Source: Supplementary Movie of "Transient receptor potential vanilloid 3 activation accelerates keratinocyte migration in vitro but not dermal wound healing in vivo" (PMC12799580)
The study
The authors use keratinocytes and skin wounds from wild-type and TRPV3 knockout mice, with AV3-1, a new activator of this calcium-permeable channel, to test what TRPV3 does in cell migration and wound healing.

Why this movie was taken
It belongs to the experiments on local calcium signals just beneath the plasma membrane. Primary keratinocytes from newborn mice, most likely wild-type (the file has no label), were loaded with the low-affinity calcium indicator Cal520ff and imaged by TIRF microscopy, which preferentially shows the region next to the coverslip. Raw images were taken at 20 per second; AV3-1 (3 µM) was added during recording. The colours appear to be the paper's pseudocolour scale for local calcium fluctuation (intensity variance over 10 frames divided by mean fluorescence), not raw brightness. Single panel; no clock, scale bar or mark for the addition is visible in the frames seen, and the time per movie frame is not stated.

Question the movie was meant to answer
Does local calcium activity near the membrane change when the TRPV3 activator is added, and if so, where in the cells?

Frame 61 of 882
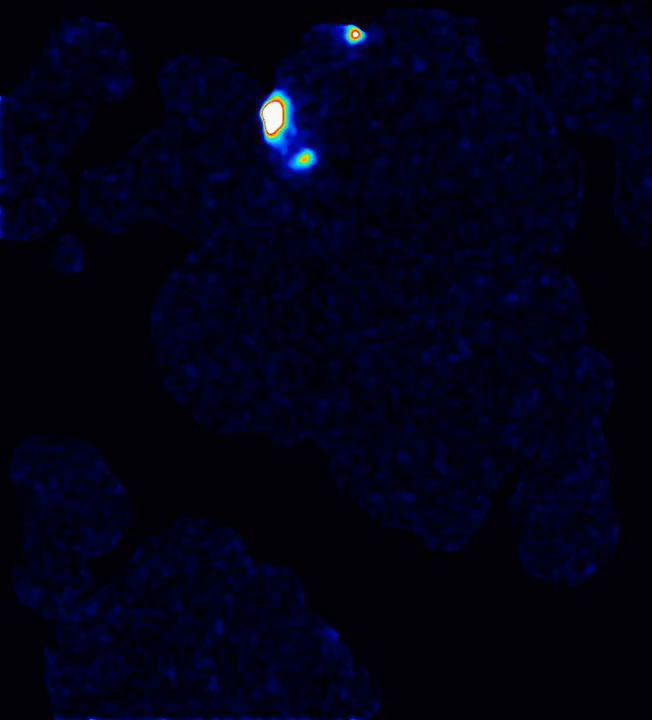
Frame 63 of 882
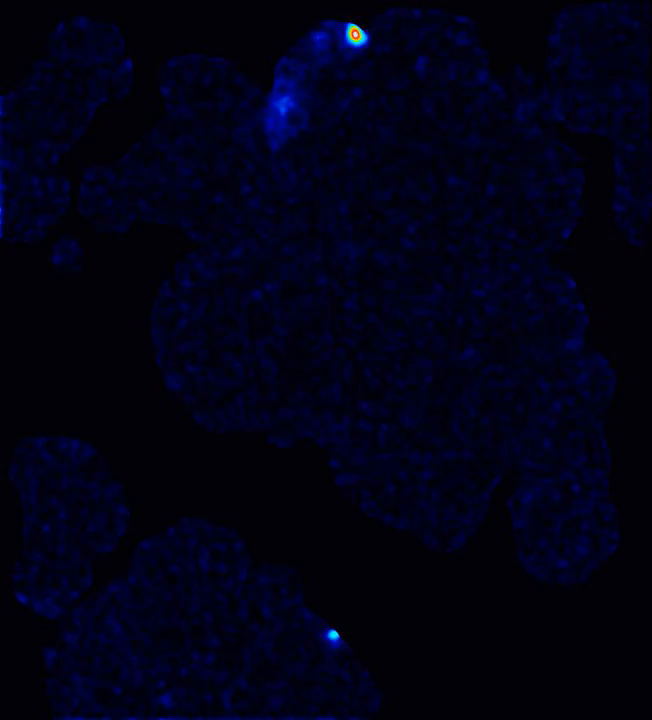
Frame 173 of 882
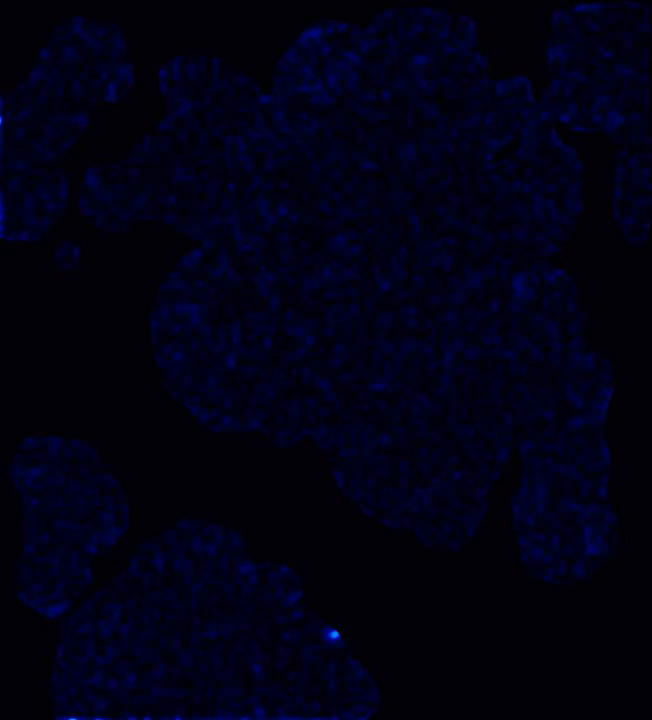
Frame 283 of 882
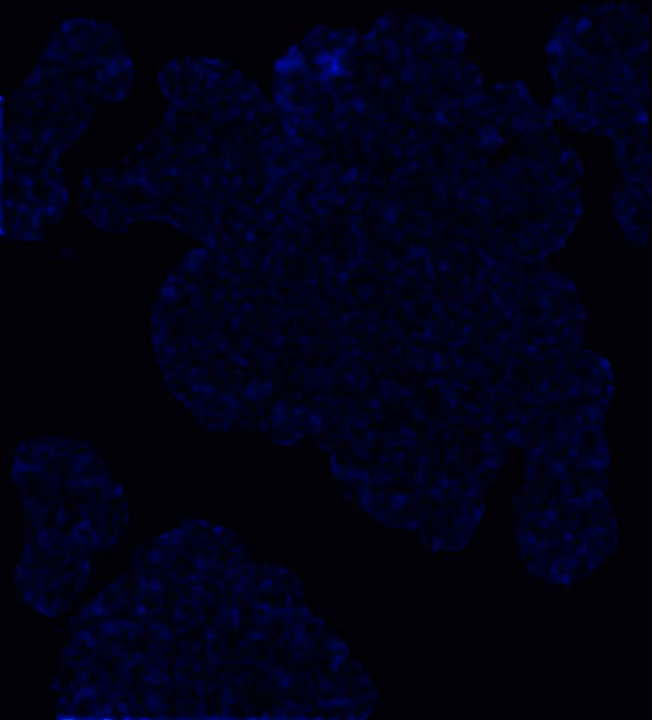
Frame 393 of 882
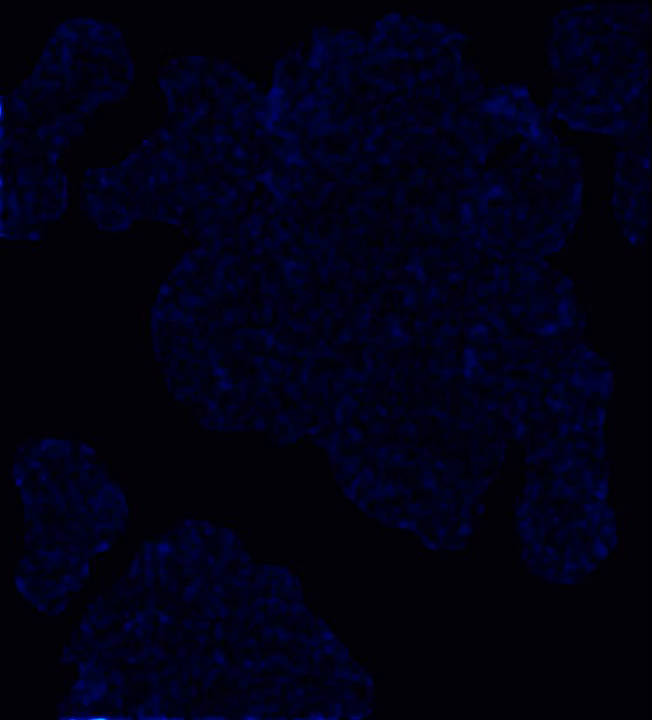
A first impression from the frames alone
The longest-lived calcium hotspot lies where the sheet later splits. Seen: the cleft fires at 61 and 76, restarts at 279, and fires in trains almost to the end. Gaps appear inward of it by about 830-855, and a slit lies beside it by 881. Known: calcium can drive actomyosin contraction, and Piezo1 flickers gather at traction hotspots in other cell types (PMC6685976). Inference: the site may mark a strained cell border, or its calcium may help pull the cells apart. The hotspot comes hundreds of frames before the visible slit, so it could be an early sign of separation. The evidence is one site.

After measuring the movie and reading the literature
Calcium hotspot not shown to predict splitting
One notch between two skin cells fires calcium signals through most of the movie, but only one of seven dark gaps in the sheet opens beside it, in the last few frames, and the gaps may simply be thin cell borders falling below the display's brightness cut-off.

The claim needs two tests that cannot be run: raw fluorescence, to tell real separation from a dim border dropping out of the display, and other movies, to repeat it. What follows concerns one island in one movie.

Half the observation stands. At a notch between a left-hand cell and the thin lamella of the large central cell, calcium events occur in 184 of 441 available frames, from 61 to 879, with silence from 161 to 277. No other site is as active.

The splitting half is weak. A slit beside that hotspot is seen in three kept frames, 877-881, and not at 873. The two inward gaps appear by about 195-255 and 375, not 830-855, and one partly recloses before reopening. One of seven gaps lies within 15 µm of the cleft hotspot (p = 0.31). Four of seven, including the largest and earliest, are over 30 µm from any recurrent hotspot. Margin retreat at the cleft is ordinary, at the 69th percentile.

Some measurements lean the other way. Three of seven gaps are within 15 µm of some hotspot (p = 0.087); margin near hotspots retreats 10.5 px against 6.5 px elsewhere; and mask loss around one hotspot in another cell is 21% against 12% overall. A general association between hotspots and border loss is therefore not excluded. Thin edges could favour both, which is inference.

Black areas are also not direct evidence of splitting. The movie shows variance over mean inside a mask, and the mask shrinks by about 12% along nearly all borders at three thresholds. Raw Fig. 2A shows dim lines near three of the seven gaps, though the movie begins with them mostly filled (mapped by hand, capture time not stated). Knockout mask borders also seem to recede between Figs. 2E and 2F, by eye, with hardly any sparklets in 2F. My best reading, at about 60%, is dim borders crossing a cut-off. Bleaching or dye loss as the cause is untested, and real movement probably contributes.

Fig. 2C, matched by frames 501-699, already prints the cleft hotspot and several gaps. The paper explains edge sparklets partly by flat geometry and does not discuss gaps. The nearest opened work, PMC8577841, links PIEZO1 enrichment to keratinocyte edge retraction over hours. What remains new is one late coincidence, so I score it low.

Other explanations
1. Real border retraction across the culture, not caused by calcium (about 25%). For: toothed margins, reopening gap, abrupt cleft slit. Against: near-uniform shrinkage and 3 of 7 gaps already dim in raw Fig. 2A.
2. Local calcium marks or drives separation (about 10%). For: slit about 3 µm from the most active site; 3 of 7 gaps within 15 µm of a hotspot (p = 0.087); more margin retreat near hotspots (10.5 vs 6.5 px) and near (30,605); PIEZO1 enrichment is linked to keratinocyte retraction. Against: 4 of 7 gaps are over 30 µm from any recurrent hotspot, including the largest; retreat at the two most active island hotspots is at the 69th and 27th percentiles. Cause is untested.
3. Border movement creates the variance signal (about 5%). For: the site is at a border. Against: compact saturated trains with a quiet spell at 161-277 and no matching slit. Not testable without raw images.

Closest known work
Nearest opened: PMC8577841 (passages). PIEZO1 enrichment at parts of a keratinocyte wound edge goes with local retraction, and Yoda1 increases retraction. Same: keratinocytes, TIRF, local channel enrichment and edge loss. Differs: several hours, free edge, channel location rather than calcium, no cell-cell splitting in the passages read. Left as new: only that one calcium hotspot had a slit beside it at the end of one movie.
PMC6685976 (passages opened): Piezo1 calcium flickers at traction hotspots. Differs: no gap opening in the passages read.
PMC12118625 (not opened; abstract opening): pulling E-cadherin triggers PIEZO1-dependent local flickers in hair follicle stem cells. 
PMC12799580 (source, opened): TRPV3 sparklets at leading edges.

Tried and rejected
Gap-to-hotspot distances against random interior points: not significant, but seven gaps have little power and the cleft slit was included because the finding named it. Random interior points are a weak null, since gaps form at cell borders, which are not mapped. Margin retreat at three thresholds: cleft ordinary, hotspots pooled above average. Both mask measures detect cases visible by eye, the named gaps and the lost small islet. Repeated frames: none between neighbouring kept frames. Fig. 2B against 1-55, 1-199 and 301-399/401-499: no match. Searches for calcium preceding junction rupture: no direct match. Not runnable: raw intensity, junction marker, traction, knockout movie.

